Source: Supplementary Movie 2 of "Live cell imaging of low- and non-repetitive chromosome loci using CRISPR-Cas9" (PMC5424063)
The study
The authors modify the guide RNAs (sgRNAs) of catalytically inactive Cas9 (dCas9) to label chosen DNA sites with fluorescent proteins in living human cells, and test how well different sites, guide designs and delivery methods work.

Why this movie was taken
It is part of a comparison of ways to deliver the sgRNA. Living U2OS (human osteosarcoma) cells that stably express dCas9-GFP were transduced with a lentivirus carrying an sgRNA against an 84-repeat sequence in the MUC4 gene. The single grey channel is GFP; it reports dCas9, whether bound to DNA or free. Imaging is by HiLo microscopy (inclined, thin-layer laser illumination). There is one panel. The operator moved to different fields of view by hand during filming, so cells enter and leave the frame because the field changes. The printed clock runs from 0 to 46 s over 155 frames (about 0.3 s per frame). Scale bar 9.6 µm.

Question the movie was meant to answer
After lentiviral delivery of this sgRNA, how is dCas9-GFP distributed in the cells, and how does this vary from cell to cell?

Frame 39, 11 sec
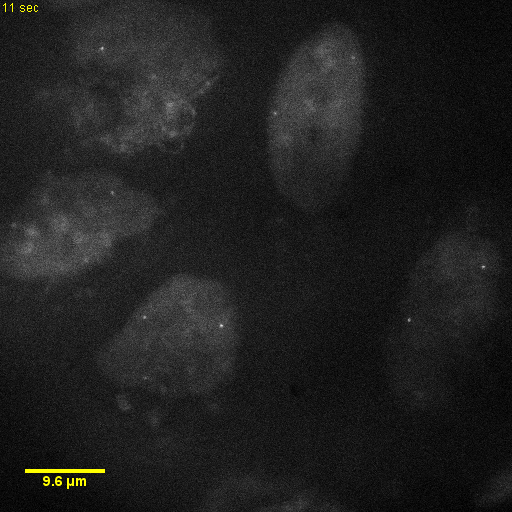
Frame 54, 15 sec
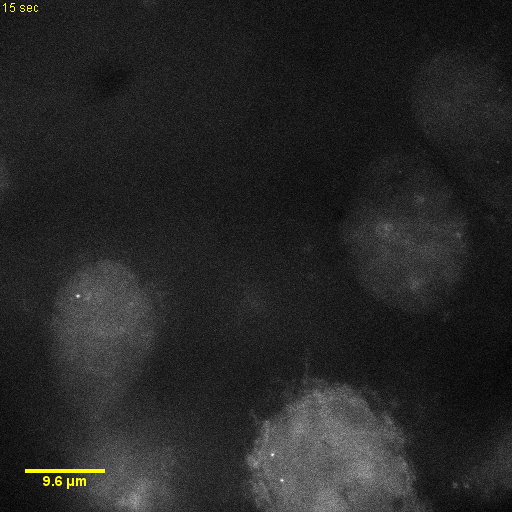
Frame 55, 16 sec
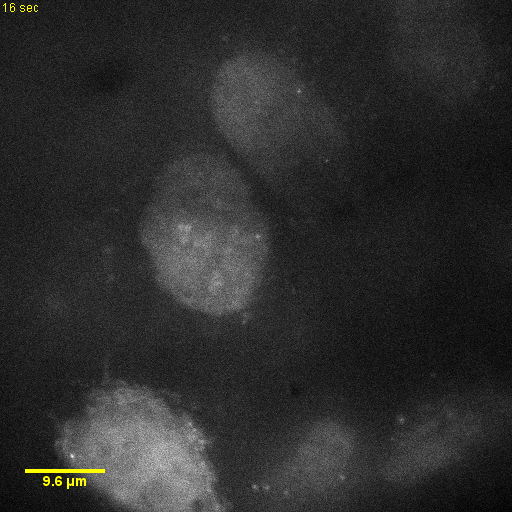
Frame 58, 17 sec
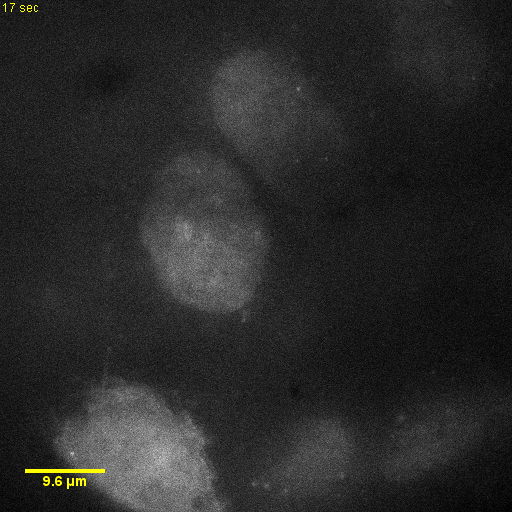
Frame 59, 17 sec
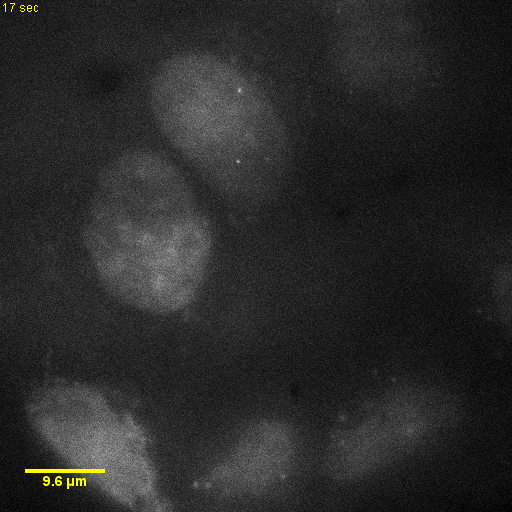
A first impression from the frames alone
Candidate MUC4 foci lie mostly near the nuclear edge. The notes count foci but never ask where in the nucleus they sit. At 10-11 s the seven points in three nuclei all look within about 2 µm of the nuclear outline. The same holds for the very bright point at 13 s, the 12 µm pair at 22-23 s, and most points at 27-29 s. In nuclei this size a 2 µm rim is roughly half the projected area, so chance could give this in one cell but is less likely across several. MUC4 is near the end of 3q, and a gene silent in bone-derived cells could be held at the lamina (inference). If real, the same label would report both position and copy number. Against it: single planes, few cells, and a focal plane near the nuclear bottom would change the apparent outline.

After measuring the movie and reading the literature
Gene spots' preference for nuclear edge is unproven
Of 28 glowing spots, probably the MUC4 gene, in 14 nuclei, 16 lay within 2 µm of the visible nuclear edge where chance predicts about 13, so the movie does not show that the gene is held there, although spots looked somewhat sparse in the middle of the nucleus.

The question is whether dCas9-GFP foci, probably MUC4, sit near the nuclear edge more than chance allows. Tested as stated, they do not: 16 of 28 foci in 14 nuclei lie within 2 µm of the traced outline, where random points in the same nuclei predict 12.9 (p 0.17). Tests that would settle the cause, namely 3D distance, a lamin marker, MUC4 FISH and a no-guide control, cannot be run on this movie.

The foci themselves are real, compact points that stay put in stationary fields. The reader's examples are accurate: seven of seven foci at 10-11 s lie 0.65-2.10 µm from the edge, the 13 s point 0.70 µm, and the 22-23 s pair 1.61 and 0.77 µm. But five foci at 3.7-6.2 µm in other nuclei were not mentioned.

A weaker pattern may exist. Twenty-two of 28 foci lie within 2.25 µm (14.3 expected, p 0.003) and five beyond 3 µm (9.9 expected); KS p is 0.027, or 0.051 with nucleoli-like areas masked. Much speaks against leaning on this. The cut-off is one of nine examined. Nine foci added from other frames do not repeat it (3 within 2.25 µm, 4.4 expected). The brightest foci sit at chance (9 of 19 within 2 µm, 8.7 expected). Moving the outline 0.36 µm in or out takes the 2 µm test from p 0.002 to 0.48. Uneven detection is not the cause: injected spots are recovered equally at all depths. Centromere foci in Movie 1 do not lean outward (13 of 46 within 2.25 µm, 21.7 expected), though from seven single-frame nuclei with looser thresholds.

Lamina attachment is untested. Held loci cut at mid-height should crowd the outer micrometre; 7 of 28 do, with 6.8 expected. But focal height is unknown, and loci on the upper or lower envelope would look central. In a model nucleus 4.4 µm high, 99% of the volume is within 2 µm of the surface, so a flat 2 µm rule says little. Median normalised distance, 0.23, resembles the paper's LAD loci, but random points give 0.27.

The source paper measures distance for LAD and non-LAD loci, not MUC4, and cites this movie for efficiency. The nearest work opened is PMC10958841: XXYLT1, on the same chromosome, moved inward after lamin B loss in another cell line. A mild outward lean of MUC4 would be a new case of a known kind.

My judgement: weak radial preference 40%, chance 40%, lamina attachment 12%, outline or focus artefact 8%.

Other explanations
1. Chance plus geometry, about 40%. For: 41-55% of each outline used lies within 2 µm; 16 of 28 vs 12.9; random points give median L/d 0.27 against 0.23 observed. Against: KS p 0.027.
2. Lamina attachment of silent MUC4, about 12%. For: MUC4 is reported as not expressed in cell lines used for imaging (PMC8567686); median L/d 0.23 is in the LAD range read by eye from Fig. 6b. Against: 7 of 28 within 1 µm, 6.8 expected; random L/d is LAD-like too. Not excluded: foci at the top or bottom lamina would look central.
3. Outline or focal-plane artefact, about 8%. For: uneven illumination; the result changes with a 0.36 µm outline shift; a bright edge focus appears between frames 93 and 97 on refocusing, so one plane samples part of a nucleus. Against: flat recovery of injected spots, which tests detection but not outline placement.
4. Foci that are not MUC4: particles also occur outside nuclei at 24-27 s. Untested; they could add to or dilute a preference and no share is assigned separately.

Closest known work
Nearest opened: PMC10958841: live CRISPR-Sirius of XXYLT1 on chromosome 3 in HCT116; chromosome 3 treated as relatively peripheral; the locus moved inward after lamin B1/B2 loss. Same: chromosome (same 3q29 band from my memory only) and radial question. Different: gene, cell line, distance from the centre, perturbation. What would be left as new is only MUC4 itself in U2OS.
PMC8567686 (opened): MUC4 not expressed in imaging cell lines; no position in the passages read.
PMC10022681 (opened): chromosome 19, near-telomeric locus at normalised radius 0.8-0.9.
PMC5863892 (opened): MUC4 labelling and non-specific foci; no position in the passages read.
PMC9581366 (opened): radial positions of other loci; no MUC4 in the passages returned.

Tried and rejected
Half-height outlines failed under uneven illumination. B24 and B26 outlines rejected as wrong; A19 dropped as a frame-cut repeat of A17. The A20 outline takes in mitochondria-like signal; it adds one focus to the 37. L/d as evidence for a LAD-like position was rejected because random points give 0.27. A toy ellipsoid 4.4 µm high, chosen after the thin side view in the lattice movie, has 99% of its volume within 2 µm of its surface, so a 2 µm rule says little in 3D. s6 and s7 do not match their listed titles and could not serve as controls. Five searches found no direct measurement of MUC4 position.

